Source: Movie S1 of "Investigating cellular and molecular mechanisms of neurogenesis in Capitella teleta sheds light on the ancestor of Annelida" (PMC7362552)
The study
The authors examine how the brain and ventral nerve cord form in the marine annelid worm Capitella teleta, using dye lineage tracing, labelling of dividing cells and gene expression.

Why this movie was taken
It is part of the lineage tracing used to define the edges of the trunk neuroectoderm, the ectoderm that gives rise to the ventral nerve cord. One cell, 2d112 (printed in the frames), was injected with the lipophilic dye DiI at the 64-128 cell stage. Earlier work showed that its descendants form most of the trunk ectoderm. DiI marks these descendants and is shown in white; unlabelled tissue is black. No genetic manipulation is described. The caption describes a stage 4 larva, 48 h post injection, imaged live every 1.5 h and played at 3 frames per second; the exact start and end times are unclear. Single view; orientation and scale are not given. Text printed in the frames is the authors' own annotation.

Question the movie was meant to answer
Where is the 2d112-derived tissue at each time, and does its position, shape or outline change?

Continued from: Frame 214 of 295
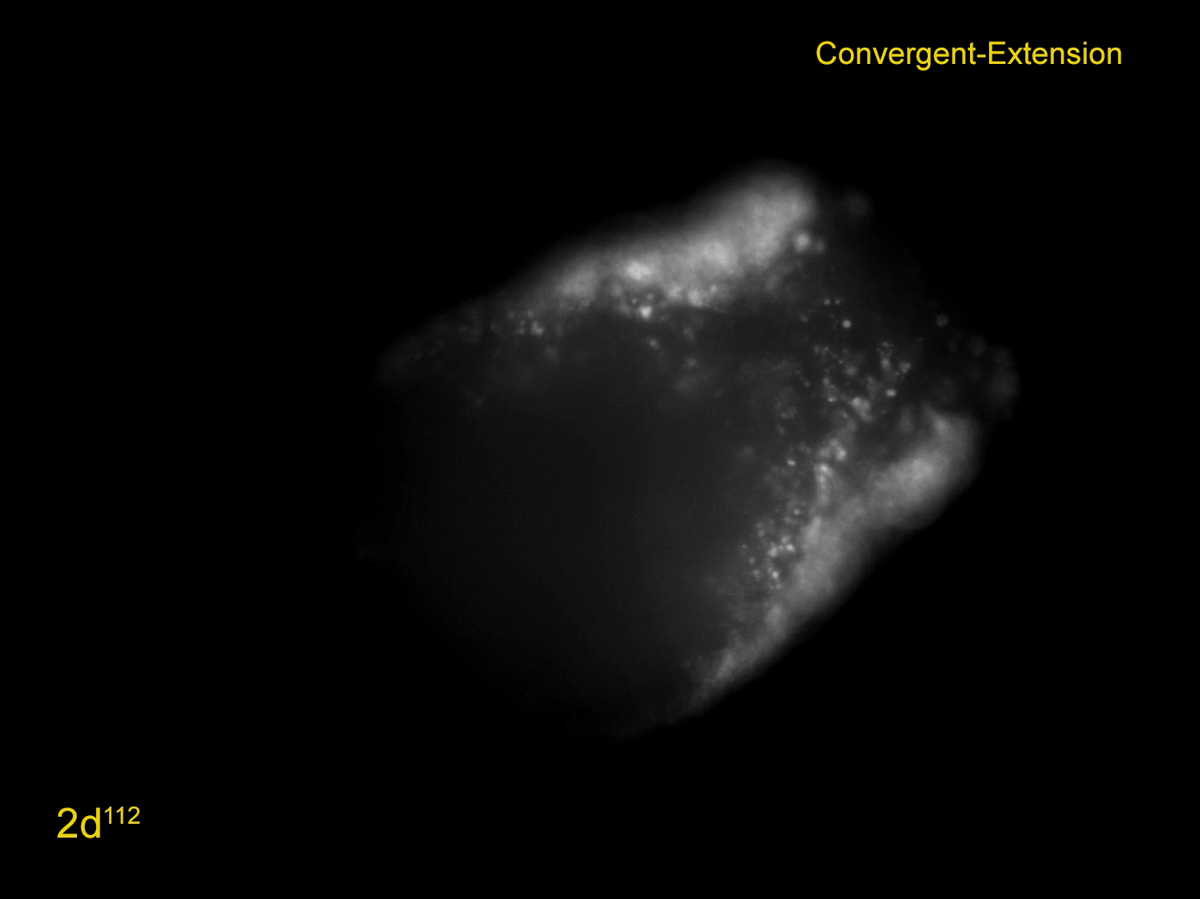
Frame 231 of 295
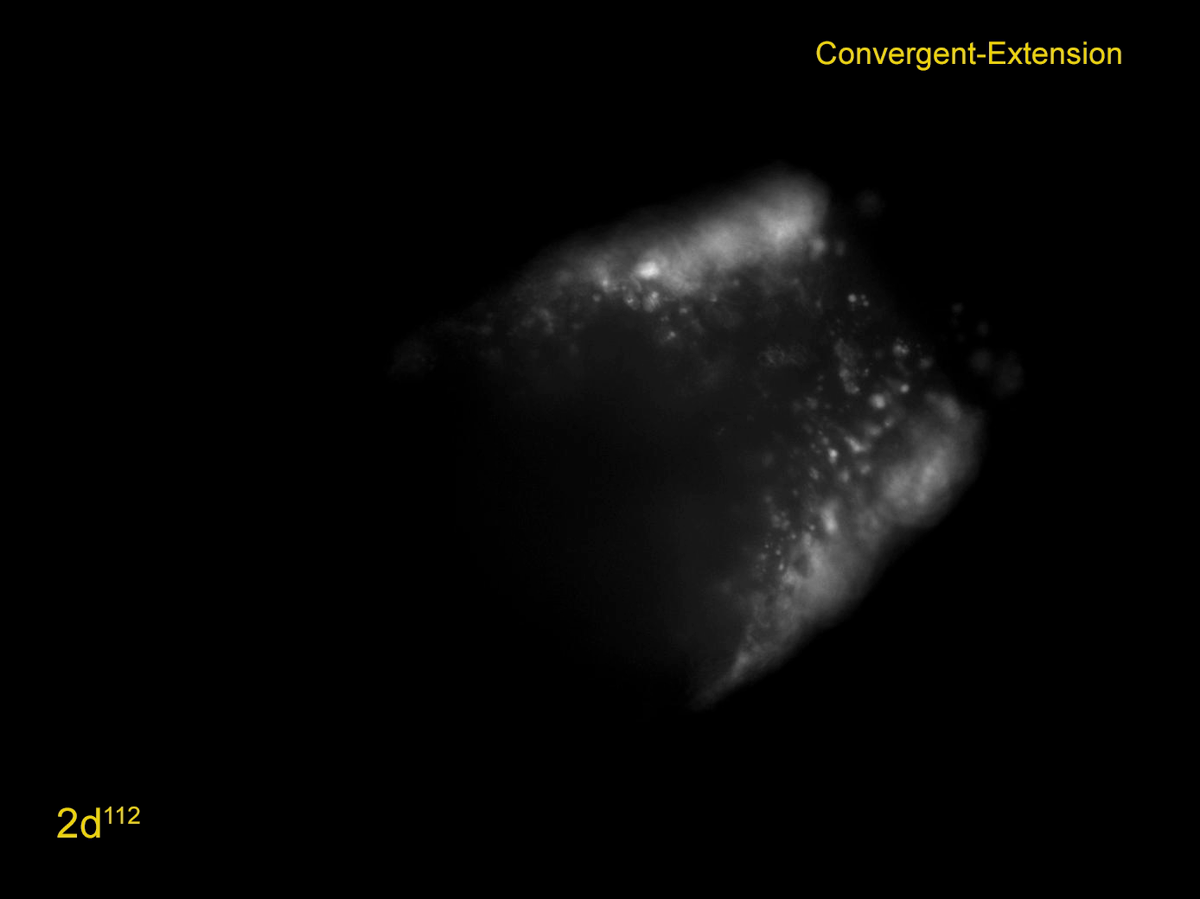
The trunk ectoderm reorganises locally without further convergence or lengthening. The mottled side's waist persists, but its foremost specks come no closer to the ventral midline, and the opposite band keeps a similar inner margin. Between the specks and lateral band, larger patches appear partway through and remain, partly filling the darker cleft. A few are drawn out across the body axis, toward the midline. In other embryos, cells elongate this way while intercalating, so this hints at convergent extension, but no cell is seen exchanging neighbours and a focus change could have revealed them.

Near the end farthest from the probable head, fine specks now form small rings in the gap. These probably outline individual cells holding dye-filled vesicles, which favours vesicles over whole cells for the finest specks. The rounded patches beyond that end persist, so they are real structures, though still detached from the sheet and possibly shed material. The faint extension at the mottled side's head-ward tip disappears as the head glow fades, so that earlier hint of lengthening does not hold. The midline remains open.

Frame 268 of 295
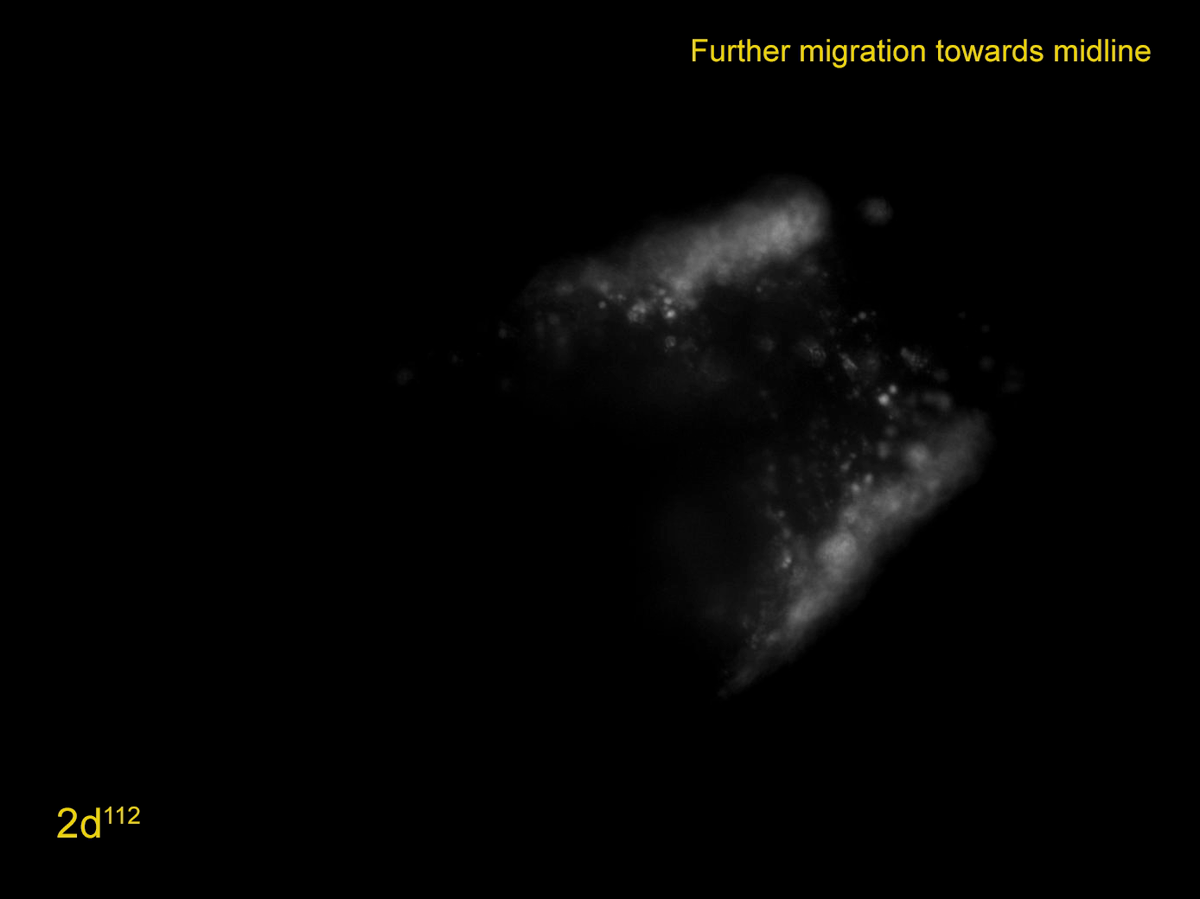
The two sides of the trunk ectoderm come slightly closer across the ventral gap, but much less than the authors' new label, further migration, suggests. Most of the gain is on the opposite side, where the band shifts a little inward with its outer border, as if carried by its tissue. The mottled side's specks briefly spread toward the midline as a broader field. By the end its foremost specks are faint, about where they began, while a dark cleft separates them from a thinner, straighter lateral band.

That band's waist flattens as the signal dims, so the waist itself is weaker support for convergent extension than I suggested. The trunk's overall width does not recover, however. From flank to flank it is as narrow as before or slightly narrower, so the narrowing has outlasted the local pinch. Roll or refocusing probably contributes to the change in the band's shape.

Near the end farthest from the probable head, speck-studded patches, probably single cells with dye-filled vesicles, hold position between the sides. They favour a stable cellular bridge there, but the central midline remains open. The round body beyond the opposite band sharpens and stands clear of it, so it is probably shed material rather than growing posterior tissue.

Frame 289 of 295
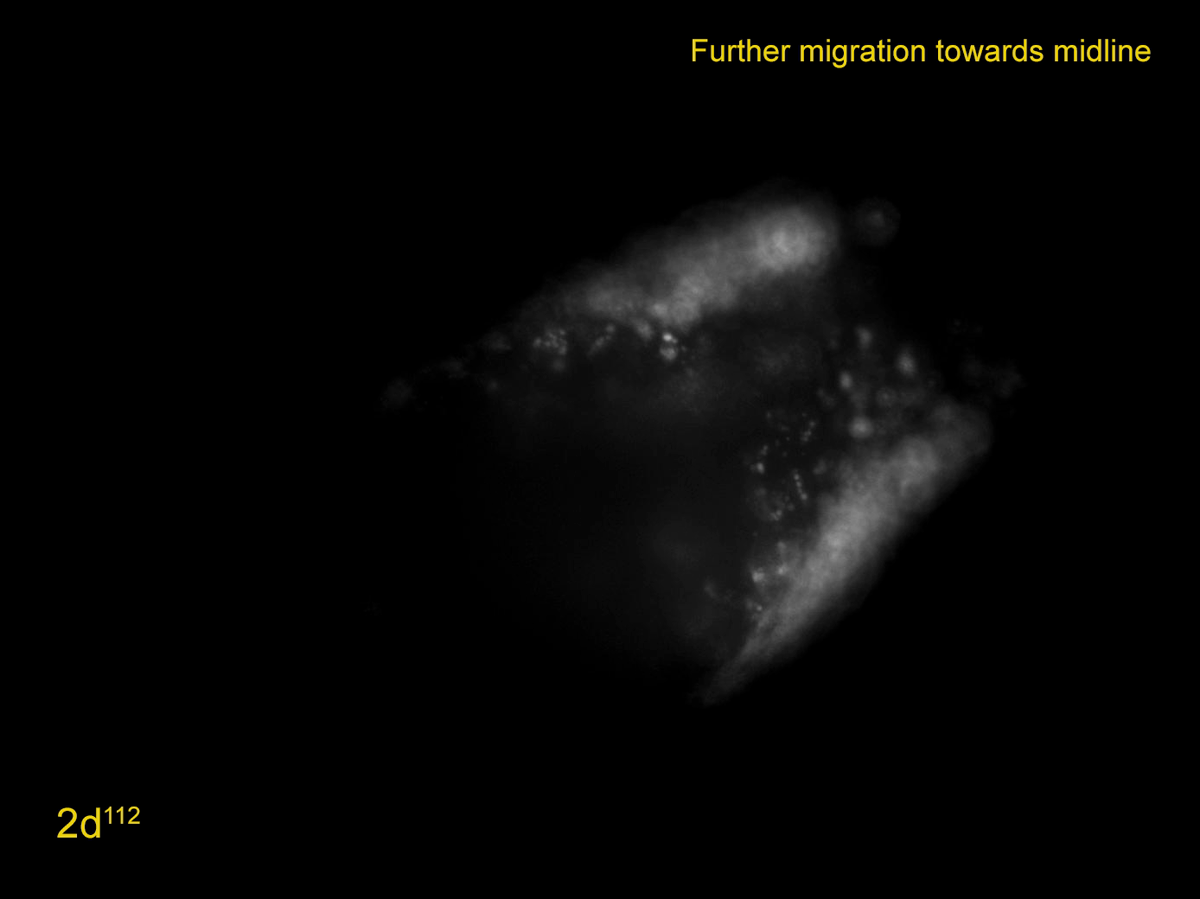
The trunk ectoderm narrows a little further, again mainly from the opposite side. There the band's outer border, inner edge and attached speck cluster all move inward, mostly late in the interval. The mottled side's outer border stays nearly fixed, so the larva has not simply shifted: the trunk loses about a twentieth of its flank-to-flank width. Because the opposite band moves as a whole, its tissue is probably carried inward as the body narrows or bends rather than by cells crawling at its front. A slight roll may add to this, since the round body beyond the band also shifts inward, though less far.

On the mottled side, the lateral band broadens and blurs. Its foremost specks gain only slight ground, and several now form sharp rings and short rows, probably dye-filled vesicles inside individual cells. Sharper ventral specks beside blurred bands suggest a more ventral focus, which would exaggerate this advance.

Both head-ward ends reach slightly outward, weakly consistent with lengthening. The cellular bridge farthest from the probable head persists but shifts slightly toward the mottled side, so it is less fixed than I suggested. The central midline remains open.

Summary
The 2d112 clone forms a sheet of trunk ectoderm extending from the dorsal side around the yolky interior. In earlier work, its descendants included the cells that build the ventral nerve cord. The movie holds 47 distinct pictures; at the stated 1.5 h spacing they would cover about 69 h if none were left out, so each step between pictures is long and hours are approximate.

From frames 1 to about 39, the two sides come closer across the ventral gap, mainly because the mottled side advances. Its front then broadens with little further gain by frame 76. Beneath these changes the trunk narrows in two phases. Flank to flank across its middle, it loses about a tenth of its width by roughly frame 126, then holds steady through most of the period labelled "Elongation". It loses another tenth at frame 181, when a waist appears. The width rebounds once, at frame 189, but is narrow again by 193 and stays so. The waist itself flattens by 268, while the narrowing continues to frame 289, about a quarter below the start. Labelled cells nearly bridge the end farthest from the probable head. The central midline stays open.

Spreading, rearrangement and body growth could all contribute. Turning, contraction and focus changes complicate single steps, and no cell is followed exchanging neighbours.

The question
The movie answers partly. The clone occupies both flanks throughout, and its position and outline change. Frames 1 and 76 show the clearest approach of the label toward the ventral midline; frame 289 is not closer at the centre than frame 76, so visible closure is early and incomplete. Frames 1, 126, 193 and 289 show the lasting narrowing. Frames 26 and 214, when the unlabelled head glows about equally, show the whole larva narrower by nearly a fifth and probably longer. Narrowing with lengthening is the shape change the authors' label "convergent extension" describes; whether cells intercalate to produce it is not shown. Isolated pictures such as frames 164 and 189, with sharper and wider-set flanks, probably reflect refocusing or bending. Later migration (frame 289) is small and shared by the whole opposite band, so it is hard to tell from body narrowing. One view cannot identify cell behaviours.

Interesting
The two ends of the gap behave differently. By frame 289 the head-ward edges of the label stand farther apart than at frame 39, while patches span the opposite end. Closure may progress from posterior to anterior, or growing head or mouth tissue may hold the front open. Some midline cells may also belong to other lineages: in earlier fate mapping, a few anterior neurotroch cells on the ventral midline came from 3c and 3d (PMC2949861). In the companion movie of a 2d11 clone, the centre likewise stays open. Confidence is moderate for the pattern, low for the cause. Three-dimensional imaging with head, mouth and neurotroch markers would test this.

The waist comes and goes (frames 181–268) while the overall narrowing persists. Body contraction may overlie slower rearrangement; muscle fibres begin to extend from the mesodermal bands at stage 5 (PMC2949861). Confidence is moderate for lasting narrowing, low for its mechanism. Reversible muscle relaxation plus tracking of labelled nuclei and membranes would separate contraction from neighbour exchange.

Diffuse label at the ventral front gives way to specks, some forming rings by frame 289, and the 2d11 movie shows the same change. They are probably dye-filled vesicles inside cells, although small cells or shed material remain possible. Confidence is moderate for the finest specks. Co-labelling membranes, nuclei and lysosomes would identify them; injecting a dextran alongside DiI would show whether the clone's true edge extends beyond the visible specks.

